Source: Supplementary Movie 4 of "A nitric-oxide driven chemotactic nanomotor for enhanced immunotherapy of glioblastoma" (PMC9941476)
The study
The authors make polymer particles about 200 nm across that carry arginine groups, meant to react with reactive oxygen species and inducible nitric oxide synthase around tumour cells and release nitric oxide as propulsion. They test how the particles move, enter cells and act as drug carriers in culture and in mice.

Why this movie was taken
It is live imaging of cultured cancer cells with one of two particle types, shown side by side. Left, labelled PMSe/A: arginine was loaded onto the finished particle. Right, labelled PAMSe: arginine is covalently built into the polymer. Grey is presumably the transmitted-light view of the cells; red is presumably Cy5 on the particles, as in the companion uptake experiment. The paper says only 'cancer cells' here, so the line is unsure. The text mentions 1 h of incubation, but the movie's frame interval, exact duration and scale are not given, and no clock is printed.

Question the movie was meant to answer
Do the cells take up the two particle types, and does uptake differ between them over time?

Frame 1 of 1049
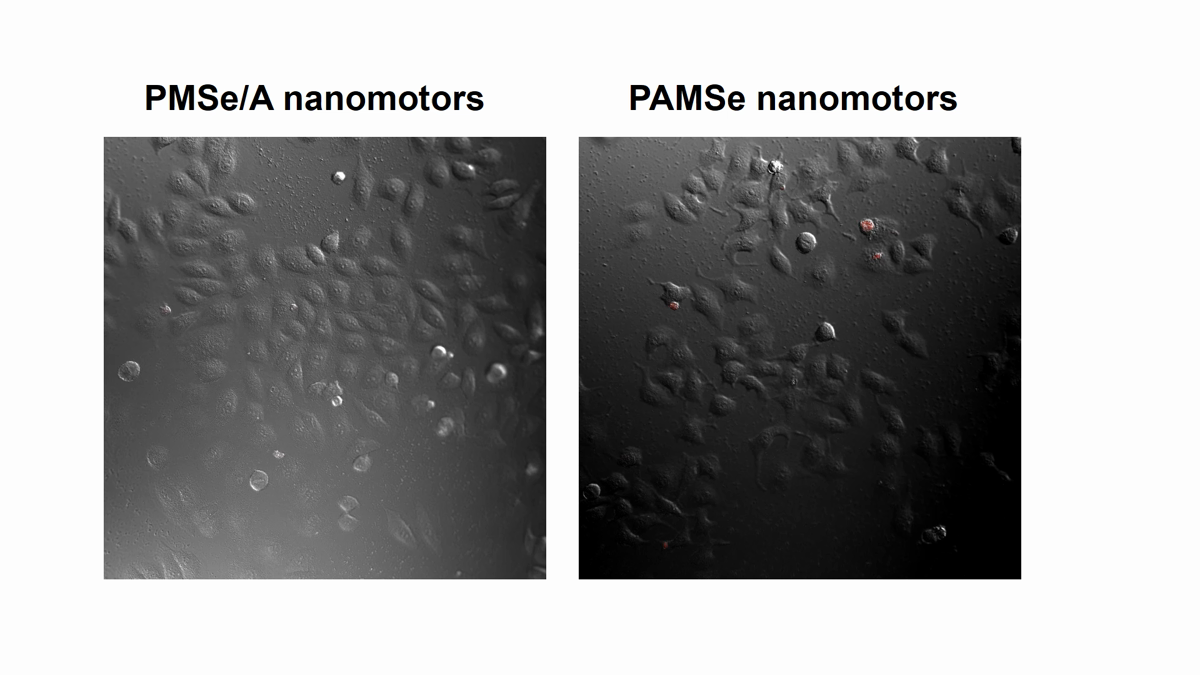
These are adherent cancer cells in culture, exposed to polymer particles that they could take in by endocytosis. In other cells, particles of about 200 nm adsorb to the membrane, are engulfed in vesicles and pass to endosomes and lysosomes; positively charged arginine can help them bind the anionic cell surface. Here arginine is also the fuel: inducible nitric oxide synthase or reactive oxygen species should convert it to nitric oxide. The comparison tests whether building arginine into the polymer (PAMSe) changes delivery relative to loading it afterwards (PMSe/A), which may leave it freer to leak away.

At the start, nearly all spread cells lack detectable Cy5 signal, so uptake has barely begun or is below detection. The PMSe/A culture is proliferating: flat cells show nuclei with nucleoli, one rounded cell has a central bar resembling a metaphase plate, and a paired cell looks to be finishing division. The PAMSe cells are patchier, some with long processes, so the two fields are not perfectly matched.

Cy5 marks only a few small, rounded or shrunken bodies, somewhat more with PAMSe. These are probably dying cells or debris, whose leaky or sticky membranes bind particles passively, so they are weak evidence for active uptake.

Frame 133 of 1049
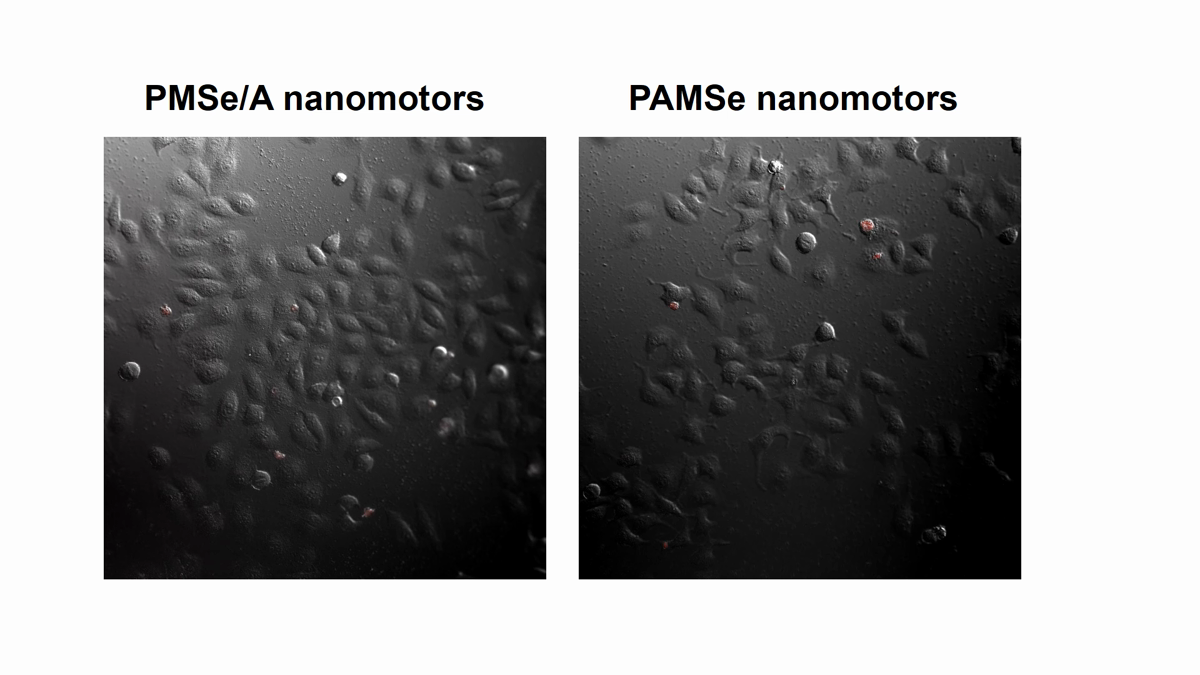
In the PMSe/A culture, particle label is rising mainly on small, damaged-looking bodies, while the spread cells show almost none. A Cy5-bearing fragment appears abruptly beside the paired cell by about frame 23 and then stays, more like drifting debris that has settled than gradual endocytosis. The other labelled bodies, including one near the rounded cell with the central bar, gain about fivefold between frames 35 and 105, starting before the transmitted light has fallen much. Particles adsorbing to exposed or leaky membranes would load them in parallel, but separate bodies brightening in the same steps also suggests a detection change.

One small ring-shaped granule at the edge of a granular island cell, present but unlabelled at the start, becomes faintly Cy5-positive from about frame 47. It could be a loaded vacuole or particles stuck to the cell, and it stands alone.

The cell with the central bar stays rounded, with no clear chromosome separation, and the paired cell does not visibly respread. Focus shifts prevent calling this a mitotic delay.

The PAMSe cells and their Cy5 are unchanged, even at their fine processes; that panel may be held still or sampled more slowly. The early PAMSe excess I noted on debris has narrowed, and says nothing yet about relative uptake.

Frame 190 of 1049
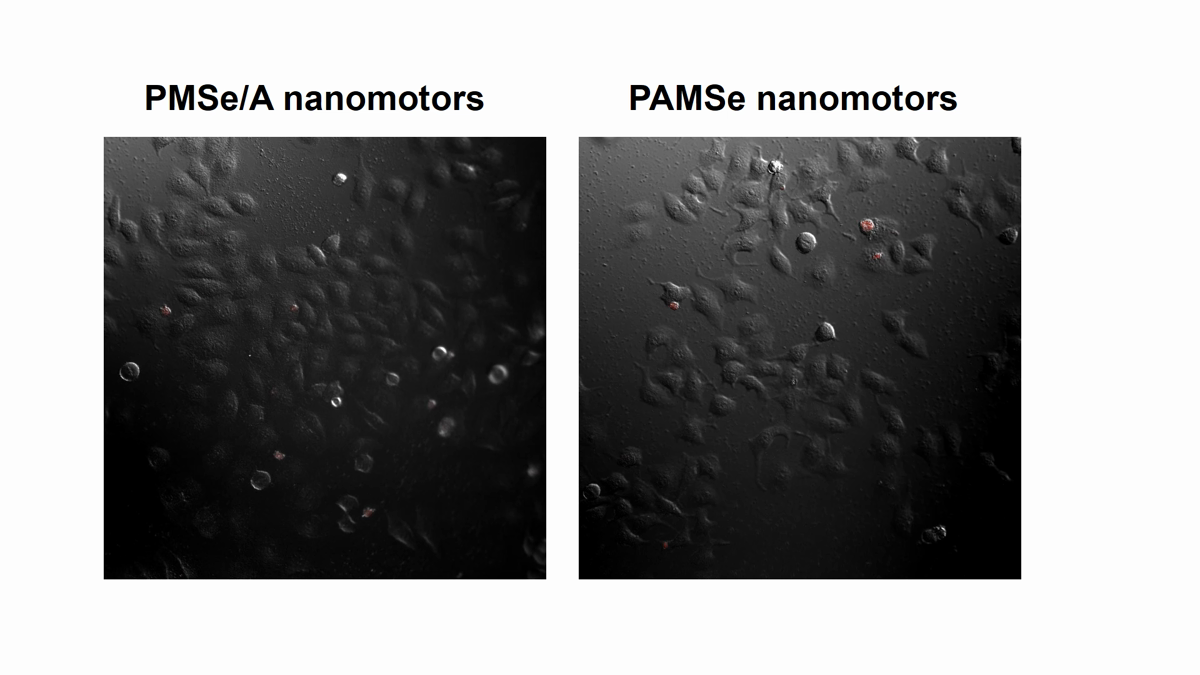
The PMSe/A cells still show no clear particle uptake: Cy5 stays on the same few damaged-looking bodies, and no new punctate or perinuclear signal, as loaded endosomes would give, emerges in the spread cells. The flat cells lose nuclear detail while taller rounded cells become more sharply outlined, so the focal plane has probably risen above the attached layer as transmitted light falls. That fading is therefore not evidence of cell death or detachment, and weak Cy5 inside flat cells could now be missed.

Labelled debris gains no further signal, although darkening should make weak label easier to see. The rise I described earlier has therefore levelled off, as it would if exposed binding sites were filled or a detection change had ended. The small body among the rounded cells keeps its faint Cy5. A blurred body nearby and the ring-shaped granule in the island cell lose about half of theirs as focus shifts, so loss of particles need not be invoked. The paired cell remains rounded beside its Cy5-bearing fragment, with no visible respreading.

The PAMSe cells and their labelled bodies remain unchanged, even in their fine processes, so a held image is still likely and relative uptake cannot yet be judged.

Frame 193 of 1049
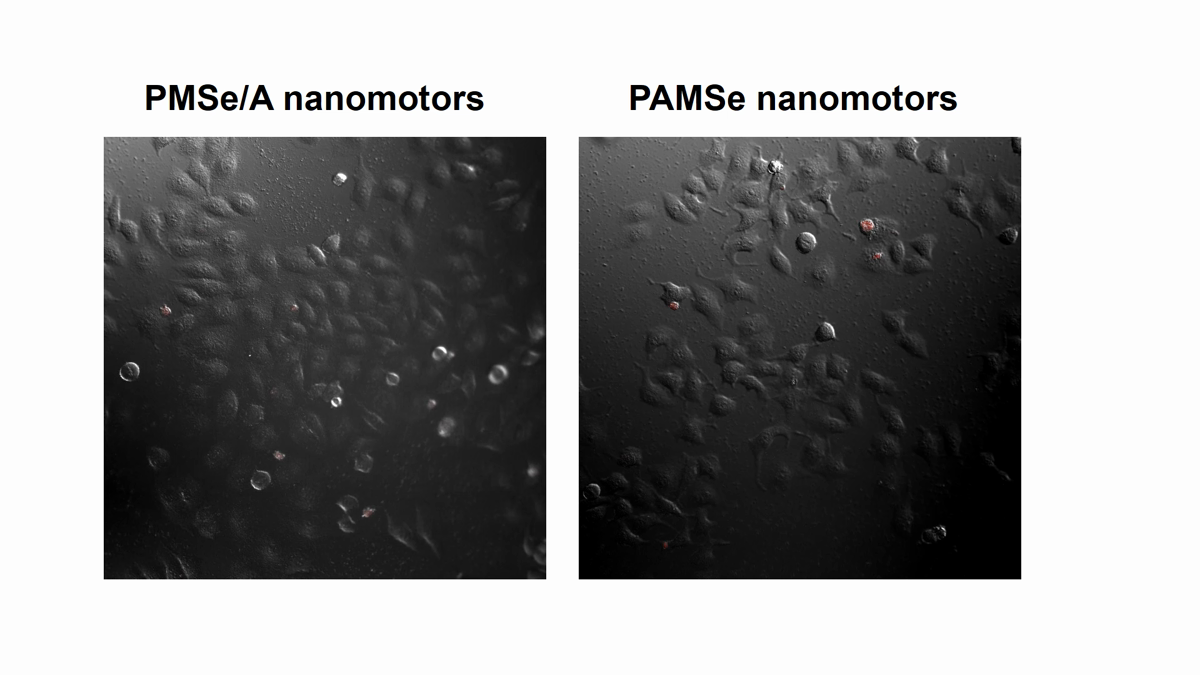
The PMSe/A cells have not visibly changed their uptake or shape in these few frames. The flat cells in the dimmer part of the culture become easier to see, with the same outlines, neighbours and, in places, nucleoli. Because the whole field brightens within two or three frames, this is a transmitted-light change rather than cells respreading or recovering. It supports the earlier reading that their fading was not death or detachment: the attached layer was there throughout.

Cy5 stays on the same damaged-looking bodies, and no new puncta appear in the spread cells. A very faint speck over one flat cell is present both before and after the brightening, so it is not new uptake, and could be a particle on the surface, one inside, or background. The rounded cell with the central bar and the paired cell are unchanged too.

The PAMSe culture also remains unchanged, so relative uptake is still undecided.

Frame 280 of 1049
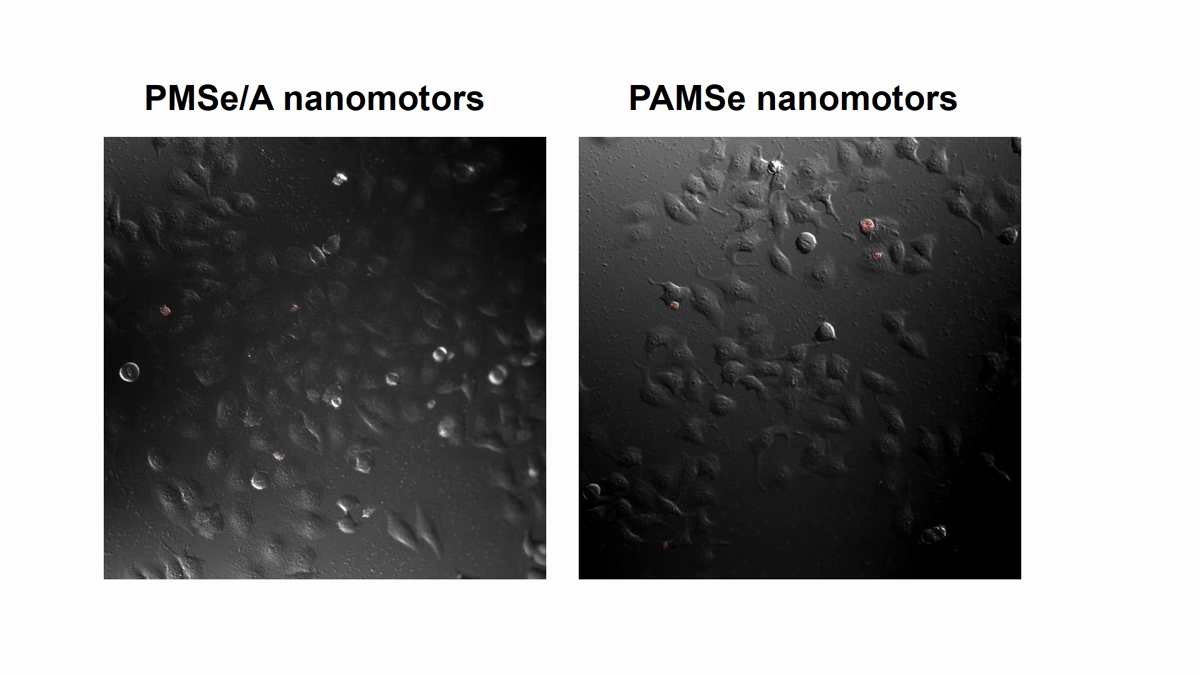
The PMSe/A cells still show no clear uptake: Cy5 remains on the same damaged-looking bodies, with no new puncta or perinuclear clusters in the spread cells. Cells at the lower end of the culture regain sharp edges and internal texture while those at the upper end dim, so a shifting transmitted-light gradient and focal plane explain both, rather than cells spreading in one region and dying in another. The lower cells are now easier to inspect and still lack clear Cy5, so poor visibility is a less likely reason for the missing signal there.

Some rounded bodies are changing shape. An isolated bright body beyond the upper edge of the island, smooth before, pushes out small knobs late in the interval, and the ring-shaped body in the central clump gains small protrusions. Blebbing of dying cells would look like this, although focus also alters their outlines. Neither carries clear Cy5, so a cell may bleb here before it binds particles. The small body among the rounded cells keeps its faint label. The cell with the central bar remains rounded without visible chromosome separation.

The PAMSe panel remains unchanged, so the uptake comparison is still open.

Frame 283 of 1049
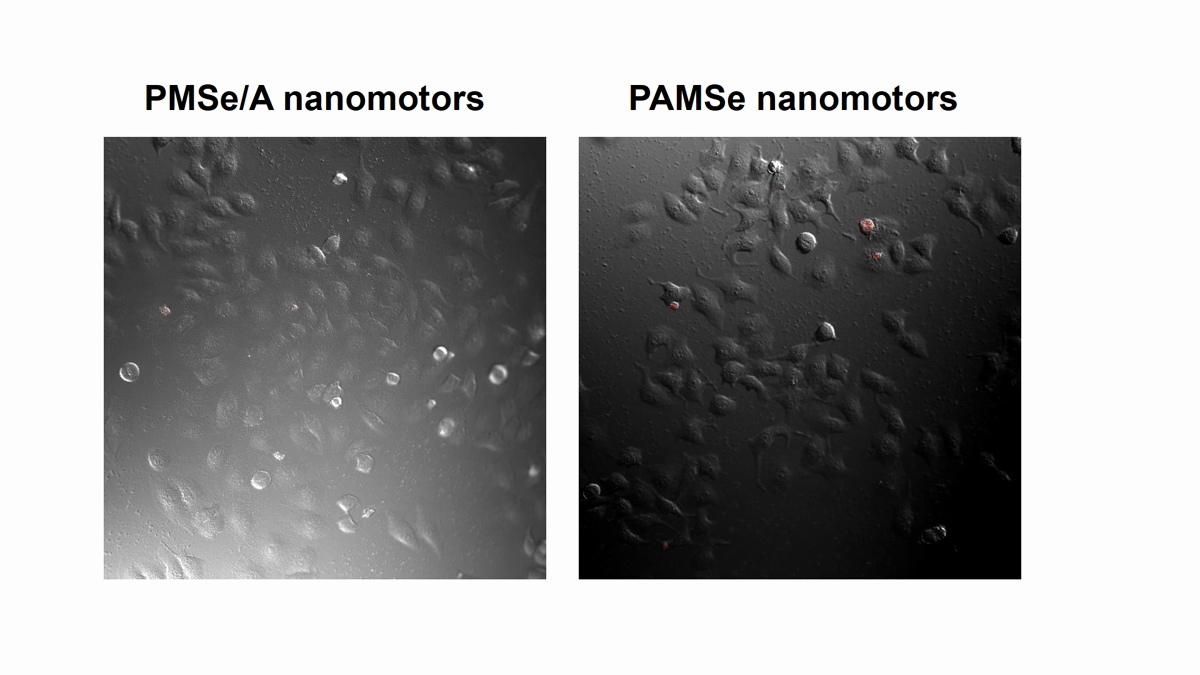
The PMSe/A cells show no new uptake or shape change in these few frames. Attached cells in the upper and central culture reappear with the same positions and neighbours as the transmitted light brightens abruptly. This confirms that their dimming was not death or detachment.

Cy5 looks paler on the damaged-looking bodies, most obviously on those in the brightest region, but each body stays in place. Particle release from several separate bodies at once is unlikely; the brighter background is probably diluting the overlay. The faint speck over a flat cell persists and still cannot be placed inside or on it. No other puncta emerge, though weak Cy5 would now be harder to see.

The cell with the central bar and the paired cell remain rounded. The polygonal cell has a clear, compact outline again, so the irregularity I noted earlier was more likely light or focus than a real shape change.

The PAMSe panel is unchanged, so the comparison remains open.

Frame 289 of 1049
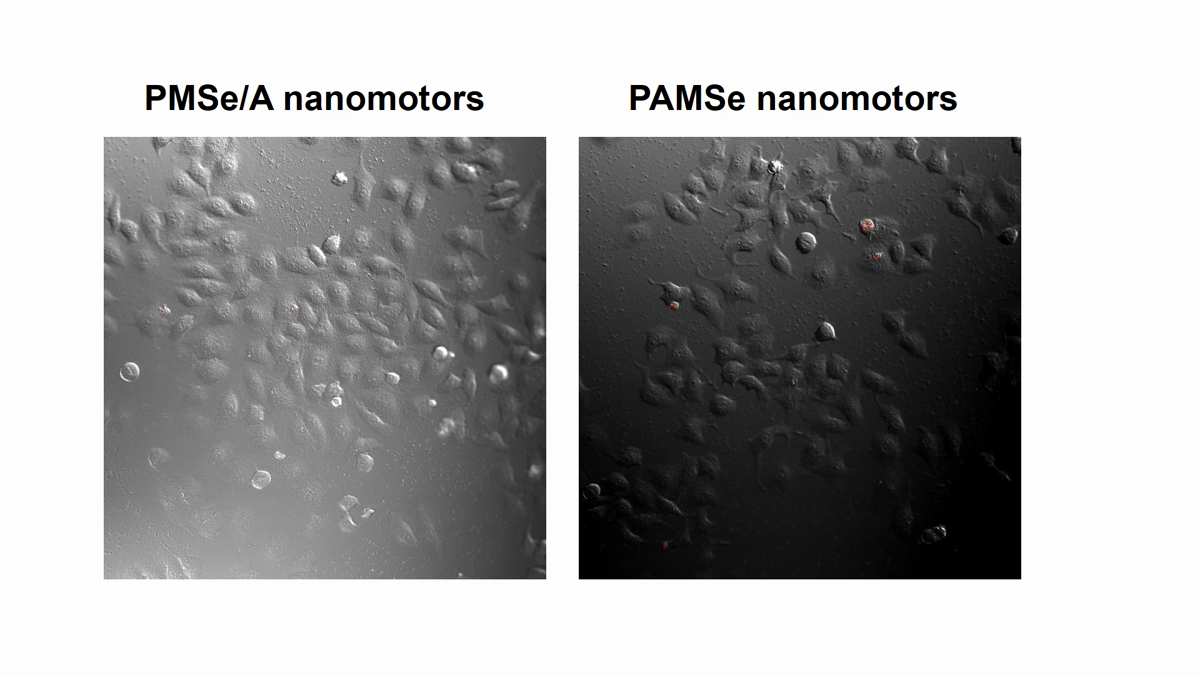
The PMSe/A cells still show no clear particle uptake, even though the attached cells in the upper and central culture are now the easiest to inspect. They form a crowded island in which many cells show nuclei and nucleoli, so there is no sign of widespread damage. No perinuclear Cy5 clusters, as loaded endosomes or lysosomes might give, are visible, although the bright background could hide weak signal.

The return of focus also shows what changed while these cells were blurred. Near the upper margin of the island, two neighbours that were closely apposed when last seen clearly now part along a small gap, roughly a quarter of a cell length, spanned at its outer side by a thin arched process. Local retraction of one cell's edge would produce this; nothing here tests whether particles cause it. The isolated bright body beyond the island now has a plainly knobbed outline, which supports blebbing over a focus effect.

Cy5 remains on the same damaged-looking bodies and the granule in one island cell, so there are no new entry events. The cell with the central bar and the paired cell remain rounded. Flat cells at the lower end blur as focus moves, with no sign of detachment.

The PAMSe panel is unchanged, so relative uptake remains undecided.

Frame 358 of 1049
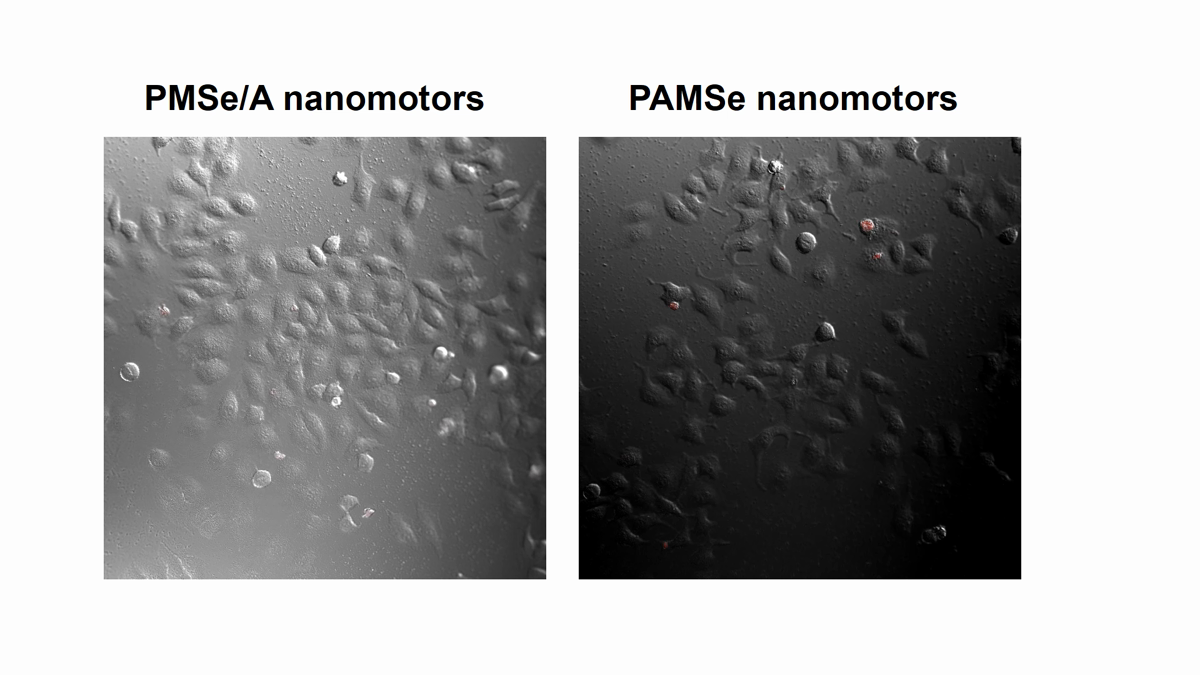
The PMSe/A cells show no clear new uptake over this interval. Cy5 stays on the same damaged-looking bodies and the faint island granule, none of which clearly grows or moves toward a nucleus. Endosomes loading with particles should instead give accumulating puncta, so entry is still below detection here, although the bright background could mask weak Cy5.

Most attached cells keep their neighbours, outlines and nucleoli, with no obvious migration, but light and focus are steady enough to show slow local changes. The gap at the upper margin of the island widens somewhat beneath its arched process, and the flat cell beside the most strongly labelled debris starts to draw in, with its margin becoming angular. The isolated bright body keeps knobbed blebs. These changes suggest mild edge retraction and isolated cell death, not a culture-wide response.

The cell with the central bar still shows no separating chromosomes, and the paired cell has not respread beside its labelled fragment. In many cultured lines, metaphase lasts only tens of minutes and cells crawl noticeably over hours, so little real time has probably passed, though mitotic arrest cannot be excluded for that one cell. The lack of uptake may therefore reflect early sampling rather than poor particle entry.

The PAMSe culture is unchanged, so the comparison remains open.

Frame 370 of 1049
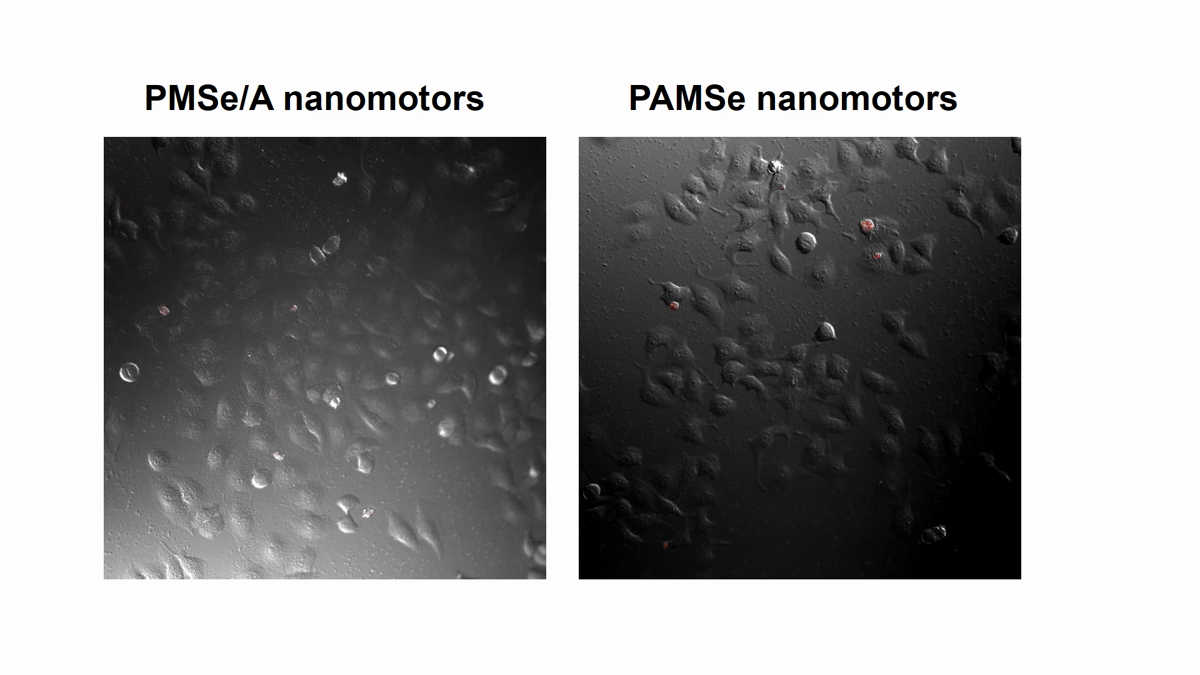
The PMSe/A cells still show no convincing particle uptake. Cy5 becomes clearer on one small body within the crowded island, but that body was already there and the signal emerges in place as the background darkens. The most strongly labelled debris brightens over the same few frames, so this is more likely label being unmasked than a new entry event. The ring-shaped granule in one island cell keeps its faint Cy5 even as its cell blurs, so it is a stable deposit and not a flicker of background.

The attached cells toward the lower end regain crisp outlines and surface texture at the same positions, while the island blurs. A shift in focus and light explains this opposite change better than spreading in one region and detachment in another. These lower cells are now well resolved and lack Cy5 clusters, although their bright background could still hide weak signal.

The cell with the central bar and the paired cell remain rounded, with no visible progress through division. The PAMSe culture is unchanged, so the comparison remains open.

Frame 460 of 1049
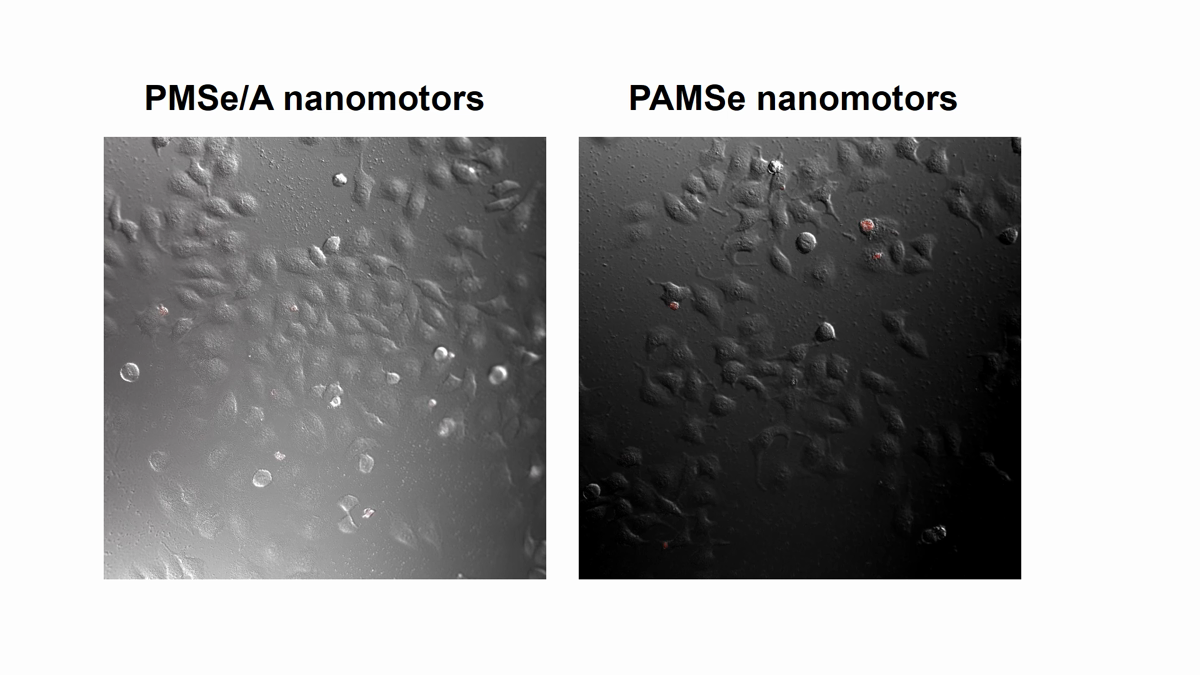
The PMSe/A cells still show no clear particle uptake. The crowded island returns to sharp view, mostly late in the interval, with the same packing and nuclei. Cells toward the lower end blur as the upper ones sharpen, so a drifting focal plane with shifting light accounts for most of the change.

A few cells have nevertheless changed shape. The gap at the upper margin of the island has widened to about half a cell length, leaving the arched process stretched over it, and the flat cell beside the most strongly labelled debris has drawn in to a star shape with spiky retraction fibres. The ring-shaped body in the central clump sheds small fragments, while the isolated bright body smooths again, so its blebs were dynamic. Retraction and blebbing fit stress or death in scattered cells, and nothing in the movie ties them to nitric oxide.

Cy5 stays on the same damaged-looking bodies, the small island body and the granule near the central rounded clump, which sharpens in place and is not newly bound. No perinuclear clusters suggest loaded endosomes, but weak signal could be lost against the brighter background.

The cell with the central bar and the paired cell remain rounded. The PAMSe culture is unchanged, so relative uptake remains undecided.

